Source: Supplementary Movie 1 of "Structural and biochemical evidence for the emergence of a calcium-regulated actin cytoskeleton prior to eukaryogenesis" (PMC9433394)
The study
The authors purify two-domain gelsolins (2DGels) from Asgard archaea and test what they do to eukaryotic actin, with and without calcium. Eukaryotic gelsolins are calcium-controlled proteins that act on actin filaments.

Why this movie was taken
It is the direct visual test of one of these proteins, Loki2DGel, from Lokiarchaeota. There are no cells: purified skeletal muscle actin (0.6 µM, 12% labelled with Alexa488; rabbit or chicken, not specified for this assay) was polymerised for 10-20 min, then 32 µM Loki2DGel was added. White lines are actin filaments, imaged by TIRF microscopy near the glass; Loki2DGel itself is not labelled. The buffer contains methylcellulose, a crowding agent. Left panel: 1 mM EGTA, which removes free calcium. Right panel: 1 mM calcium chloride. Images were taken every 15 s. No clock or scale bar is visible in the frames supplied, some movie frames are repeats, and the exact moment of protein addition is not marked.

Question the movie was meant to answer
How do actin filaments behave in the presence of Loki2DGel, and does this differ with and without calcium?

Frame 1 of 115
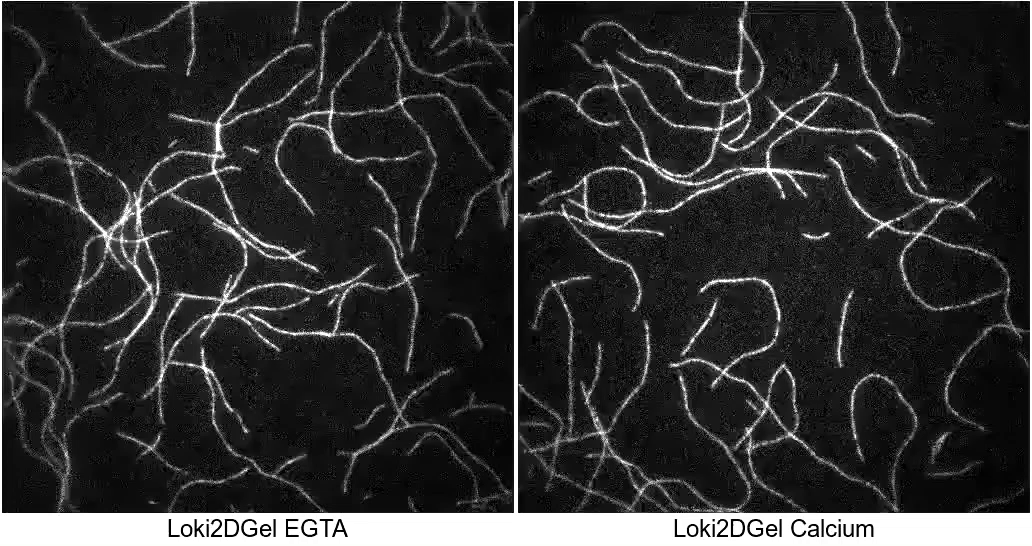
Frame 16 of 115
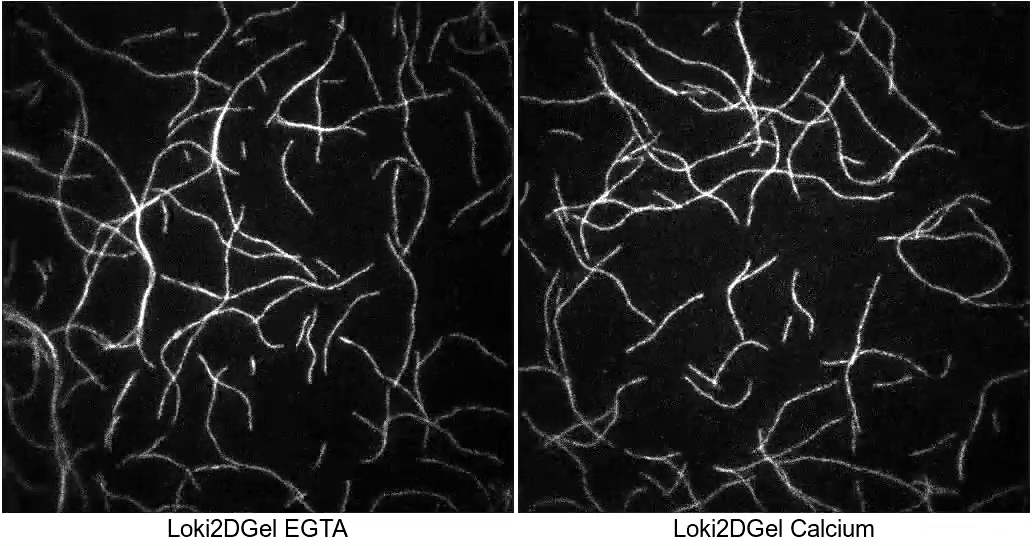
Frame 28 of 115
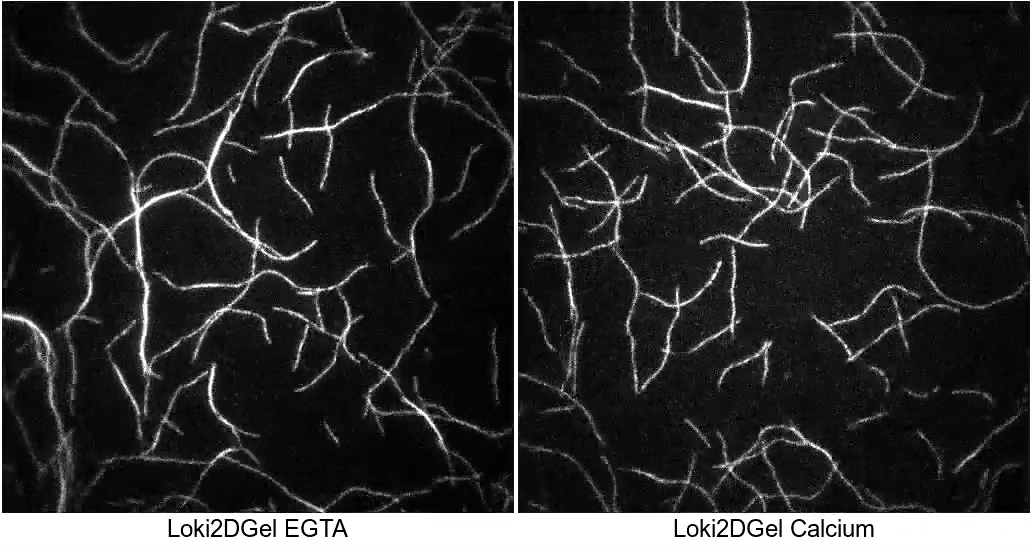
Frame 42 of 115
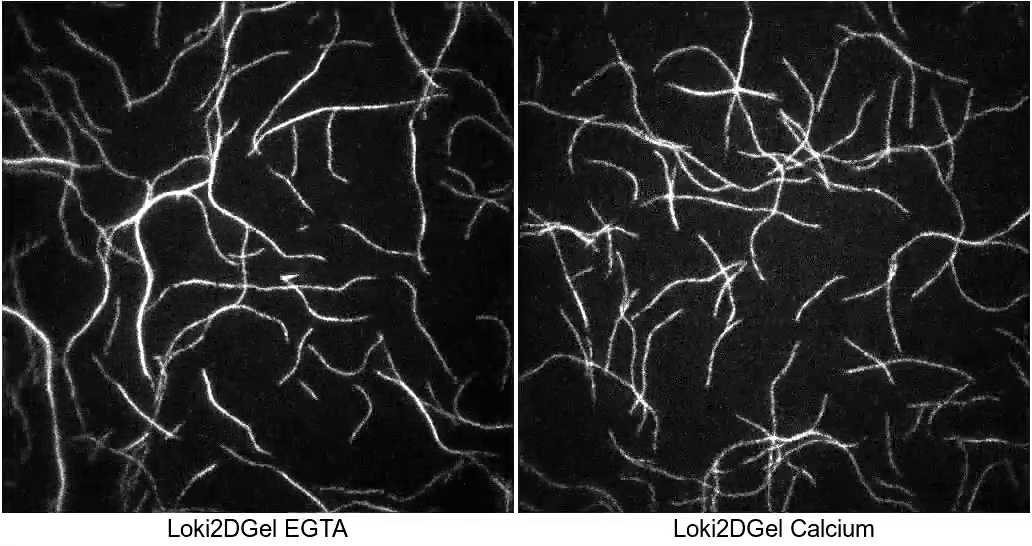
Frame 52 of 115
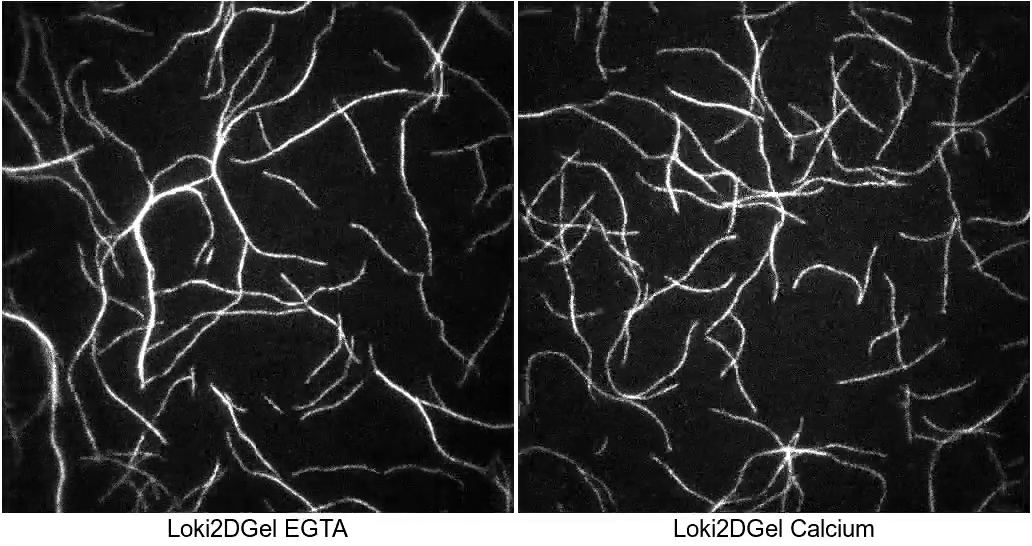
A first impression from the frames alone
Early side-by-side overlaps dissolve in calcium but mature in EGTA, as the calcium filaments shorten. Seen: in frames 1-10 several long calcium filaments lie side by side with bright overlaps, so the starting geometry for bundling exists there too. By frames 14-20 these overlaps have broken up into crossing shorter pieces. The EGTA convergence left of centre becomes a thick cable over the same period. Inference: calcium might act on bundling indirectly. Modest shortening would reduce overlap length, and so the number of weak bonds per pair, without any change in crosslink strength. This differs from the notes' main explanation of weaker crosslinking.

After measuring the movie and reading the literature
Actin filaments shorten with or without calcium
In one movie, actin filaments mixed with an archaeal gelsolin shorten over the first minutes both with and without calcium but thicken into cables only without it, and the contacts in calcium are already short-lived while those filaments are still long, so shortening alone probably does not explain the missing cables.

Loki2DGel, a small gelsolin from an Asgard archaeon, is reported to gather actin filaments into bundles, less so in calcium. The first reader proposed that calcium acts indirectly: shorter filaments overlap less and so hold each other less well. What follows rests on one movie with one field per condition. There is no actin-only control, so the cause remains untested.

The scene is there. Long filaments lie side by side in early calcium images and particular pairs part by frames 14-20, while in EGTA a convergence becomes a cable. Whether calcium loses overlap overall is unclear: the upper-field share is steady at two brightness thresholds and halves, within its scatter, at the highest. In EGTA the share climbs from below 0.1 to 0.3.

The first reader missed that filaments shorten in both panels. A mean-length proxy falls from 174 to 119-125 pixels in EGTA and from 201 to 110 in calcium by frames 22-28, then partly recovers. The few isolated filaments do not show it, but the breaks are visible. EGTA filaments build cables regardless.

I ran the test the reader named, following overlaps matched for length and brightness. In frames 1-6, 15 of 23 tracks in EGTA and 11 of 33 in calcium were still overlapped about 45 s later (p=0.029), when calcium filaments were no shorter. Over frames 1-13 it was 24 of 35 against 19 of 51 (p=0.008). The gap is weak in frames 8-16 (16 of 24 against 12 of 32, p=0.058) and strong again in frames 15-31. Shortening is thus unlikely to be the main cause; a later contribution is possible.

Why contacts last less is not shown. Lone filaments also move more in calcium from the first image, and early overlaps persist no better than lone filaments in either panel. Weaker attachment could free the whole network; a chamber or surface difference could do the same.

The paper reports fewer bundles in calcium and prints stills of these fields (Fig. 5e), without lengths or contact lifetimes. Its pelleting test found no bundling, and the authors invoke crowding plus weak interaction. Methylcellulose above 0.2% bundles actin, and fascin bundles long filaments faster, so the reader's principle is known. What is left is a modest measurement. The decisive experiment is actin alone in the same buffer, with and without calcium, in several fields.

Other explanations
(1) Calcium shortening cuts overlap length (reader): about 10% as main cause. For: proxy falls 45% in calcium vs 28% in EGTA by frames 22-28. Against: both shorten, and matched overlaps differ in frames 1-6 (15/23 vs 11/33). A later contribution is not excluded. (2) Chamber, surface or crowding-layer difference in mobility, calcium incidental: about 35%. For: singles differ from the first image by as much as overlaps. Against: in EGTA overlaps outlast singles from frames 18-31 on (0.63 vs 0.45), as real bundling predicts; but that alone does not show a calcium effect. Other movies do not settle it: early mobility is equal in the two Heim panels (0.48, 0.48) and reversed in MKD1 (EGTA 0.25, calcium 0.53), which shows panels can differ for other reasons. (3) Methylcellulose depletion alone: likely a background in both panels, cannot alone produce a difference. (4) Cause of shortening (handling breakage, light, dilution, or Loki2DGel itself): untested; being in both panels argues against a calcium-only cause. (5) Artefact: repeats were removed and illumination normalised; brightness falls in the first images (34.7 to 26.6), which could add false breaks, but the per-frame threshold agrees and breaks are visible.

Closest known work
Nearest opened: PMC9433394 (source), same movie: fewer bundles in calcium; gives no lengths or lifetimes. PMC9479110 (opened): fascin bundles long filaments faster than short and the authors suggest a minimum overlap to resist separation; same principle as the reader, but different crosslinker, formin-set lengths and no calcium switch. PMC2443286 (opened): methylcellulose above 0.2% bundles F-actin at 9.5 uM; supports depletion as background; much more actin, no gelsolin. PMC10949937, PMC4654503, PMC12674126 (search abstracts only): fascin protects from cofilin; calcium-dependent lily villin family; villin severs, caps and bundles. Left as new: only the measurement that, in this one movie, both panels shorten and matched contacts persist less in calcium from the start.

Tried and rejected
Net loss of overlap in calcium: not found at two thresholds, a non-significant-looking fall at the highest. Looser length proxy: too many false ends, replaced. The length proxy failed on the noisy MKD1 calcium panel (about 1,300 false ends); its positive control is instead a related isolated-filament measure, which falls from 65 to 21 px median during overt severing, so the proxy itself has no independent positive control. Isolated-filament medians in Movie 1 rest on about 1-9 filaments per frame and show no clear decline; in EGTA they rise slightly at first (19 to 33 px), so they do not support shortening, though they exclude the long networked filaments. The left EGTA hub as sole source of the gap: rejected for frames 1-13 (30/45 vs 19/44 outside it), not for frames 8-16 (13/27 vs 11/23). Mobility as full explanation: not rejected. Literature searches for Asgard gelsolin bundling returned only the source paper as direct match.

